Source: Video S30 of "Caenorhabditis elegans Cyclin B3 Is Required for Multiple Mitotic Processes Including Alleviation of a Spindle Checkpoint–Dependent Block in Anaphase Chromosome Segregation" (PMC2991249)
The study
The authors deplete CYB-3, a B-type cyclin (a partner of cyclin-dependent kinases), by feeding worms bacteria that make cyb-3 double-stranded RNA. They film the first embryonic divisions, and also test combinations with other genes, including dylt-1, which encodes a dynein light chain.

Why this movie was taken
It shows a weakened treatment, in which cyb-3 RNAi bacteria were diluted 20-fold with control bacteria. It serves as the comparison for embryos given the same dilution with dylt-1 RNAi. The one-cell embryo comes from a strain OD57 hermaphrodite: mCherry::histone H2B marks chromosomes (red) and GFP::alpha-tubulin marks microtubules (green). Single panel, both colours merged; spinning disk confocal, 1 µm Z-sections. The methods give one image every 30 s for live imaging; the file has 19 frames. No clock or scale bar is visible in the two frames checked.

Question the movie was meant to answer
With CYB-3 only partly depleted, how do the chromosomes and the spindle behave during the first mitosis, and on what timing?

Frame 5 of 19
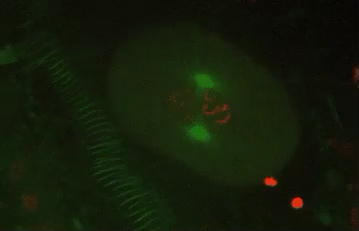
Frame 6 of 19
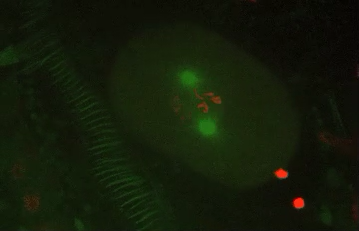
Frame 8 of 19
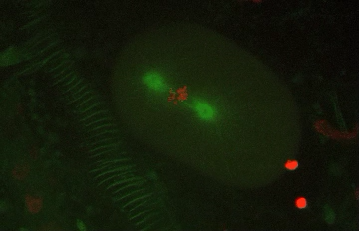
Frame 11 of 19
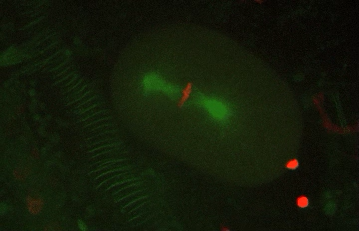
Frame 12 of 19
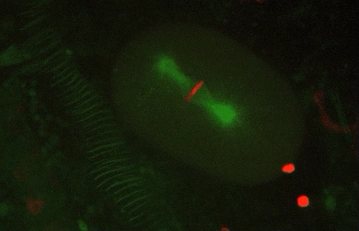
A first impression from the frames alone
Sisters separate late but together, as if partial CYB-3 loss changes timing more than fidelity. Frames: a compact plate exists by frames 11-12, and the H2B bands then part as two clean parallel sheets in frame 14, about 4.5 min after probable envelope opening at the stated 30 s rate. No obvious lagging mass is left at the midzone in frames 15-16. Earlier notes place the control at 2.5-3 min and undiluted depletion in a long block. Inference: residual CYB-3 may set when a switch is thrown (checkpoint silencing, APC/C or separase activation, or a kinetochore-dynein step) rather than how many chromosomes separate. A threshold of this kind would give graded delays and then all-at-once anaphase. One embryo and one plane limit this.

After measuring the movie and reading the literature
Delayed but clean chromosome separation with less cyclin B3
In the one film of a worm embryo with cyclin B3 only partly removed, the chromosomes separate about 90 seconds late but then together and at normal speed, which the paper already reports; the film does not show what causes the delay.

What could not be tested comes first. There is one film of dilute cyb-3 alone, with no clock, no checkpoint marker and no measure of CYB-3 level. The cause of the delay and any threshold are therefore inference.

What is seen, in 1 of 1 such film, is late but synchronous chromosome separation. Envelope breakdown falls between frames 4 and 5, and two chromatin sheets first appear in frame 14, about 4.5 minutes later at the stated frame rate. The control, which has a clock, takes about 3 minutes, and the two dylt-1 films about 2.5. In the sampled frames of the two stronger depletions no split occurs.

Once begun, separation looks ordinary: 17, 25 and 29.5 pixels in frames 15-17 against 16.5, 25 and 31 in the control, in embryos of equal length. The gap is nearly empty, and an added blob of one twelfth of a sheet would have been noticed in frames 16-17, though half that would not. In frame 14 the sheets still touch in an X, so 'clean parallel sheets' is too strong.

The reader inferred that residual CYB-3 sets when an anaphase switch is thrown. Synchronous separation cannot show that, because normal anaphase looks the same. Plate thickness gives a mixed answer. By a strict cut-off the plate is tight at 195 seconds here and at 105 seconds in 3 of 3 comparison films, which places the delay before the plate. By a looser cut-off the plate forms 30-60 seconds late and then waits 30-90 seconds longer than in those films. Aligning on 17-pixel separation makes the total delay 120 rather than 90 seconds. I therefore withdraw my earlier claim that all the time is lost in alignment, and favour a mixed delay.

The paper agrees on the main point. It states that dilute embryos separate about 90 seconds late, citing this video, and plots about 245 against 152 seconds in six and eleven embryos. Its image row shows a band by about 1:30-2:00 and anaphase at 4:00. Its fixed-embryo counts show no significant rise in prometaphase at this dose, which speaks against an alignment-only delay. The checkpoint and dynein model is the paper's own. The nearest later worm study raised rather than lowered CYB-3 dosage.

Nothing of the main finding is new. One small mismatch remains: the paper plots flat pole distance, while the poles here spread by about a quarter after frame 13, in one embryo.

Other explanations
1) Late switch after alignment (checkpoint silencing, kinetochore dynein or APC/C), the reader's inference and the paper's favoured model. For: text 'significant metaphase delays'; dylt-1 rescue; Fig 6A dilute row shows a band by about 1:30-2:00 and anaphase at 4:00; Fig 7 metaphase slightly raised, not significant. Against: strict plate timing in S30. About 25%.
2) Alignment delay alone. For: strict cut-off. Against: loose cut-off, Fig 6A, Fig 7. About 10%.
3) Normal variation, imaging stress or in-utero position. For: n=1, no clock, tissue beside the embryo. Against: about 245 s (n=6) versus 152 s (n=11), p<0.05; Methods say embryos were cut out. About 5%.
Limits on 'fidelity intact': small or out-of-plane lagging chromatin is missed. 'Threshold': not tested; synchronous separation is what normal anaphase looks like, and there is one intermediate dose.

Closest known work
PMC2991249 (source, opened): the same result and movie; nothing of the main finding is left as new. PMC3411242 (opened): CYB-3 dosage affects precision of anaphase onset, but by increase to three copies, 25% of embryos delayed, independent of MDF-1. PMC7660922 (opened): Drosophila CycB3 activates the APC/C; cites SAC-independent anaphase delay after silencing in syncytial embryos, and reports segregation defects in cultured cells.

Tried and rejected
Repeated or spliced frames: none, S30 inter-frame differences 2.07-3.44. Slow anaphase: not seen for the first frames after the 17 px stage. Scale mismatch: rejected, embryo lengths about 200 px. My first-draft claim that the whole delay precedes the plate was withdrawn: it fails at a looser cut-off and sits badly with Figs 6A and 7. Two-peak pole finding failed in S30 frames 13-15; the third listed peak was used. Otsu embryo segmentation failed on S30. S6/S8 thickness was measured only by a different object-based method and is not compared numerically. CYB-3 level, checkpoint signal and a dilution series cannot be tested in these files.

